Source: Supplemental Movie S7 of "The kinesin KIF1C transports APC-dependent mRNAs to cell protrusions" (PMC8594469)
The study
The authors investigate how a class of mRNAs reaches its place in the cytoplasm of mammalian cells, and which kinesin motors, if any, are involved. They deplete individual kinesins with siRNAs and follow single mRNA molecules in living cells.

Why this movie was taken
It is one of a set comparing cells given control siRNA or siRNA against one of several kinesins. Here a live NIH/3T3 mouse fibroblast was transfected with siRNA against the kinesin KIF5B. It stably expresses a reporter mRNA (β-globin coding sequence, 24 MS2 binding sites, mouse Net1 3′UTR) and MCP-GFP (green), which binds the MS2 sites so that reporter mRNAs appear as green spots. Cells were imaged about 30 min after plating, by spinning disk confocal, at 6.67 frames per second for 1 min; the clock is in seconds. Left: raw signal. Right: the same signal with accumulated tracks of individual RNA spots overlaid (only tracks longer than 2.5 s; warmer colours mean more linear tracks). Scale bar 5 µm.

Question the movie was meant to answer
Where are the reporter mRNAs, and how do they move, in a cell treated with KIF5B siRNA?

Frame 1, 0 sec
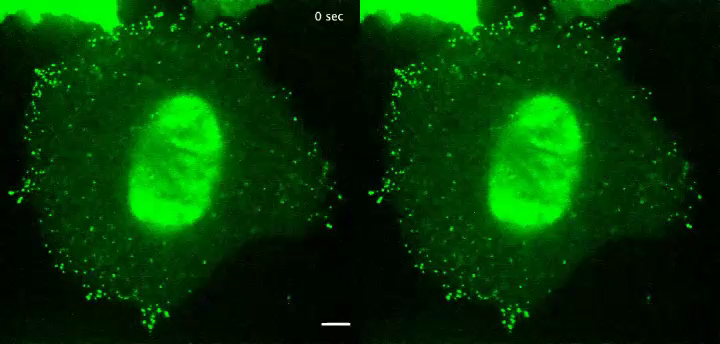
This fibroblast carries a reporter mRNA whose Net1 3′UTR acts as an address label. In other work, this UTR sends mRNAs to cell protrusions in a way that depends on the tumour suppressor protein APC and on microtubules, whose plus ends mostly point toward the fibroblast edge. A plus-end-directed kinesin could therefore carry the mRNA outward, and anchoring could hold it there. MCP-GFP binds the MS2 hairpins, so each spot reports one mRNA or a small cluster. The bright nucleus probably holds mostly unbound MCP-GFP, which in such reporters usually carries a nuclear localization signal, so that glow should not be read as a store of mRNA.

The siRNA targets KIF5B, a widely expressed kinesin-1 heavy chain. If KIF5B were the essential carrier, mRNAs should fail to build up at the edge and outward runs should become rare.

At the start, the reporter mRNAs are already strongly peripheral: spots line much of the cell margin and crowd at its corners and pointed protrusions, while the cytoplasm around the nucleus holds only scattered, mostly fainter ones. Peripheral accumulation therefore persists under this treatment, although the frame cannot show how complete the depletion is, or whether these mRNAs are moving or anchored. No tracks have accumulated yet.

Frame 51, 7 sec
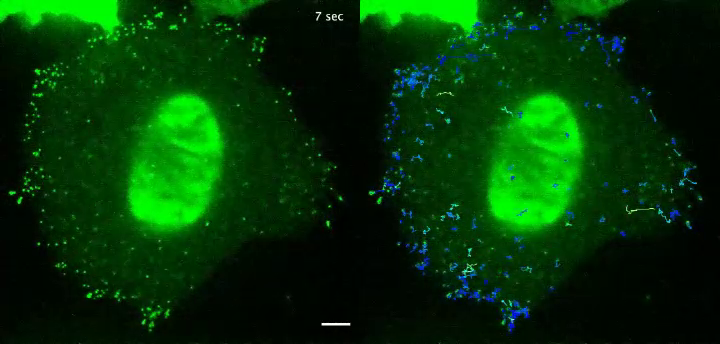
The reporter mRNAs show two behaviours here: most are held in place at the cell edge, and a few make directed runs through the cytoplasm. Spots crowded at the corners, margin and pointed protrusion jiggle within tight, non-linear tracks and keep their positions for 7 s, as expected if they are tethered, perhaps to APC complexes at microtubule ends, or caged by dense cortex.

Runs go both ways. In the first 2 s, one bright mRNA near the corner by the neighbouring cell travels about 6 µm inward at roughly 3.5 µm/s; it was too brief to earn an overlaid track. Another, between the nucleus and a lateral corner, first shifts a little, then covers about 3 µm toward that corner within 1–1.5 s. A third, on the opposite side, moves outward more slowly, about 3 µm in 3 s. The two fast, straight runs fit a motor on a microtubule better than diffusion: dynein probably pulls the inward one. Outward transport therefore still occurs in this KIF5B-siRNA cell, by another kinesin (KIF1C is the main carrier in other work, PMC12002053) or by leftover kinesin-1. Three runs are too few to give a frequency.

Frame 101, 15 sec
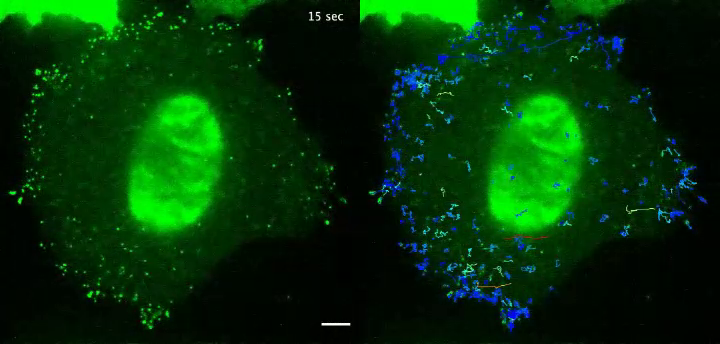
Motor-driven mRNA transport continues in this cell: two more reporter mRNAs make long, nearly straight runs, both within about 8–12 s. One passes just beneath the nucleus for some 7 µm, running alongside it. The other starts inward of the pointed protrusion and travels about 6 µm mainly parallel to the mRNA-rich margin, away from the protrusion, drifting only about 2 µm closer to the edge. Each covers roughly 2–3 µm/s at its fastest and stays on course, too straight for diffusion, so microtubule motors are likely. Neither is a clear delivery to the edge, and either could be pulled by a kinesin or by dynein, because local microtubule polarity is unknown.

Most other mRNAs remain confined, and the peripheral accumulation is unchanged, consistent with anchoring or caging at the margin. The long path along the edge near the neighbouring cell is probably a linking error between crowded spots. Directed movement thus tolerates this KIF5B siRNA, through another motor or residual KIF5B.

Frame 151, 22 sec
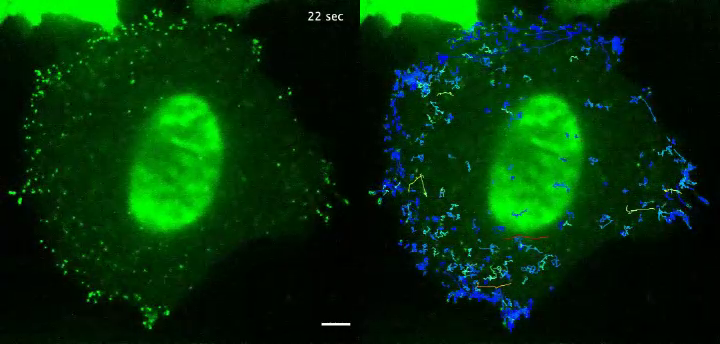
Two reporter mRNAs run in succession through the same spot and take different routes, as if microtubules cross there. Between the nucleus and the lateral edge, the first covers nearly 4 µm in a straight line within about 1–1.5 s, from 15 s, roughly parallel to the edge. It then stays near the far end of that run, jiggling, for the rest of the interval.

At about 21 s a second mRNA passes the place where the first set off. It heads toward the edge, closing from about 6 to 3 µm away, and by 22 s is turning to run alongside it. The first is still parked throughout, so this is a different molecule rather than one reversing. Motors probably carried both, at about 3 µm/s for the first and somewhat slower for the second. The first run shows that a straight segment need not be outward delivery, and that an mRNA can stop short of the margin after it. A shorter, fairly linear movement also appears within the mRNA-rich corner on the opposite side.

Most mRNAs elsewhere remain confined and the margin stays populated, so peripheral retention still holds under this siRNA.

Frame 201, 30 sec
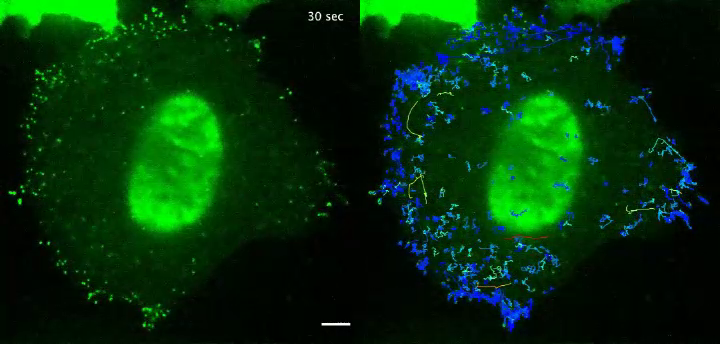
A long, curved run shows an mRNA following what is probably a bent microtubule. Between the nucleus and a lateral edge, one reporter mRNA leaves an area of confined movement after about 26 s and heads toward the edge. It then bends smoothly alongside the margin toward the mRNA-rich corner, ending by about 29 s slightly farther inward and short of the crowded spots. It covers nearly 8 µm at roughly 3 µm/s, too persistent for diffusion. In other fibroblasts, microtubules often curve near the cortex, so one motor could turn this way without any switching. Kinesin or dynein could be pulling it.

The second mRNA seen running by 22 s moved another 1 µm or so alongside the edge, then stopped by about 23 s within 2–3 µm of it. It had thus approached the edge and stalled before reaching the crowded margin. A bent path appears near the opposite corner, but its direction is uncertain.

Most mRNAs at the margin keep their positions. Retention and rapid transport thus both persist in this KIF5B-siRNA cell, and the runs seen here show movement along the periphery as well as toward it.

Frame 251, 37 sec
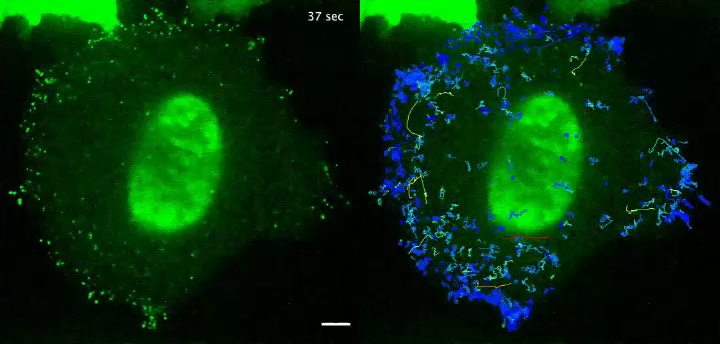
Reporter mRNAs keep making occasional directed runs, and one repeats the inward trip seen at the start. Between the nucleus and the corner near the neighbouring cell, an mRNA covers about 4 µm on a slightly bent path in little more than 1 s, around 31 s. It moves inward from about the same place as the mRNA of the first 2 s, so a lasting microtubule track probably runs here, with dynein a likely motor. A slower run of about 3 µm, near the lateral margin leading toward the pointed protrusion, goes outward between about 31 and 33 s.

Beside the nucleus, another mRNA traces a smooth loop roughly 2 µm tall between 34 and 36 s, ending near its start. It may have followed a sharply curved microtubule or been carried around an organelle. The linearity score ranks it low because net displacement is small, so the score can miss active movement.

mRNAs at the margin remain confined in place. Peripheral retention and motor-like movement thus both persist under KIF5B siRNA, with residual KIF5B still possible.

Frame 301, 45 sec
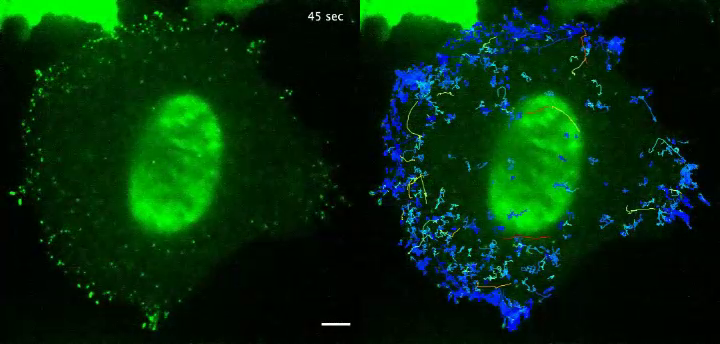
Microtubule motors probably carried reporter mRNA right across the nuclear region here. One mRNA starts at the nuclear flank at about 38 s and runs roughly 5 µm in a nearly straight line by 40 s. Little progress follows until about 42 s, when a second track starts at the same endpoint and curves another 6 µm to the opposite flank. The two are probably one mRNA that paused and resumed, although the tracker scored them separately. Such steady travel suggests a microtubule passing over or under the nucleus, rather than movement within it.

Another mRNA, between the nucleus and the corner near the neighbouring cell, runs outward about 5 µm between 42 and 43 s and reaches the mRNA-rich margin. Its route starts alongside the earlier, probably inward run, so traffic there may go both ways.

Margin mRNAs stay confined. Fast outward delivery therefore still occurs under KIF5B siRNA, by another kinesin or by residual KIF5B.

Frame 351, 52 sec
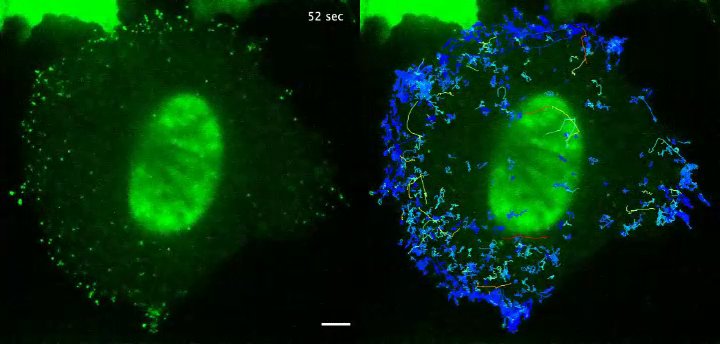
Outward transport continues: between the nucleus and the lateral edge, a reporter mRNA makes a nearly straight run of about 3.5 µm between 49 and 50 s. It moves at about 3 µm/s, closes from about 5.5 to 3.5 µm from the edge, then stops and stays there. A motor therefore brought it nearer the margin without placing it among the crowded mRNAs.

Fast transport does not always lead outward, however: the mRNA that probably crossed the nuclear region by 45 s may now be turning back. Its track continues a little along the nuclear flank until about 47 s. A new track then leads back along the flank for some 5 µm by 49.5 s, turns sharply, and strikes out about 3 µm over the nucleus by 52 s. A distinct spot follows the later turn, so the bend itself is probably real; the earlier part is lost in the bright nuclear MCP-GFP, and the tracker may have joined separate spots there. If this is one mRNA, it may be switching microtubules or changing between kinesin and dynein.

Margin mRNAs still mostly jiggle in place, so retention and intermittent outward movement both persist under KIF5B siRNA.

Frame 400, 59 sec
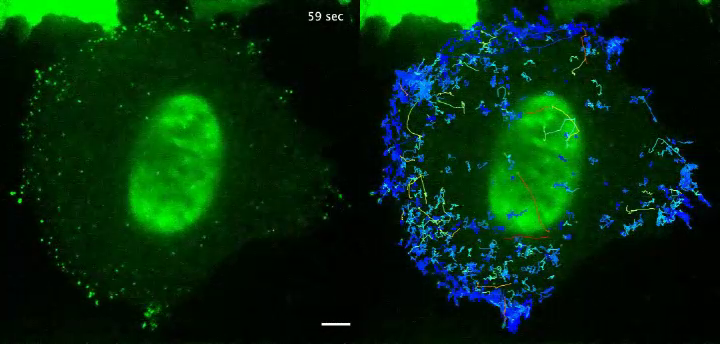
A motor carries a reporter mRNA on the longest run yet, and it does not lead to the nearest edge. From about 55 s, one mRNA leaves the nuclear border close to where the earlier run beneath the nucleus began. It passes over the nuclear region for about 11 µm at a fairly steady 2.5 µm/s, and is still moving at 59 s. It probably follows a microtubule above or below the nucleus, pulled by dynein or kinesin.

Another mRNA, between the nucleus and the mRNA-rich lateral corner, lingers for 2 s or so, then moves about 4 µm toward that corner from about 58 s. This resembles a cargo engaging a motor for outward transport. A highly linear track also enters the pointed protrusion for about 5 µm after 56 s; it may be a delivery, but crowding there makes a linking error possible. The possible turn-back seen at 52 s bends again, then ends by about 56 s.

Most margin mRNAs remain confined. Over the minute, this KIF5B-siRNA cell retains peripheral mRNA and intermittent fast transport, which argues against an essential role for KIF5B in either. One cell without measured depletion cannot exclude residual KIF5B or a modest fall in run frequency.

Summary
The Net1 3′UTR marks this reporter mRNA for the fibroblast's periphery, where microtubule-based delivery and local retention could together maintain its accumulation. At 0 s, mRNAs already crowd the corners, the pointed protrusion and much of the margin, and they remain there at 59 s: throughout, more than half of the spots outside the nucleus lie within 3 µm of the edge, a zone covering about a third of that area. Most move only within small, non-linear tracks, consistent with tethering or caging.

A minority make fast runs of about 3–11 µm, often at 2–3.5 µm/s, which fits microtubule motors. Some go outward (at about 31–33 and 49–50 s, and one reaching the mRNA-rich margin at 42–43 s); two go inward (0–2 s and about 31 s). Others run along the edge (by 15 and 30 s) or cross the nuclear region, probably above or below the nucleus (38–45 and 55–59 s). The system thus combines stable peripheral retention with occasional, probably bidirectional transport.

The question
In this KIF5B-siRNA cell, reporter mRNAs are concentrated at the periphery, especially at corners and protrusions, throughout the minute (0–59 s). Most are confined; a few make directed runs outward, inward, along the edge or across the nuclear region. The companion movies help with whether KIF5B matters. The control-siRNA cell looks much the same (roughly 50–70% of spots within 3 µm of the edge, against 54–62% here), whereas the KIF1C-siRNA cell has only about 30–35% there at the start. A rough count of fast runs per visible mRNA is slightly lower here than in the control and about half the control value in the KIF1C cell. KIF5B thus appears unnecessary for keeping mRNA peripheral or for fast runs, and KIF1C is the better candidate, as other work reports (PMC12002053). This is one cell per condition, depletion is not shown and residual KIF5B could suffice, so many cells are needed.

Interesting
1. The margin is unevenly occupied: mRNAs crowd corners and convex edges, but the concave edge beside the pointed protrusion is nearly empty from 0 to 59 s. Edge geometry, adhesion or microtubule access may set retention. The pattern is clear; the cause is a guess. Micropatterned cells with labelled microtubules, APC and adhesions could test it.

2. Routes seem to be reused. Near the corner by the neighbouring cell, two mRNAs run inward (0–2 and about 31 s) and one outward (42–43 s) along nearly the same path, and the run beneath the nucleus (by 15 s) and the later crossing (from 55 s) start close together. A few lasting microtubules, perhaps the detyrosinated ones this pathway needs in other work (PMC5638855), may carry traffic both ways. Confidence is moderate for the shared paths, low for the cause. Imaging detyrosinated microtubules, a centrosome marker and dynein alongside the mRNA would test it.

3. Protrusion tips hold some larger, brighter spots than the interior. These could be multi-mRNA clusters, or simply unresolved neighbours; in other work, such clusters form at retracting protrusions and are translationally silent (PMC6639073). Confidence is moderate for the difference and low for clustering. Calibrated single-molecule FISH with super-resolution could count mRNAs per spot, and a nascent-peptide reporter could show whether they are translated.

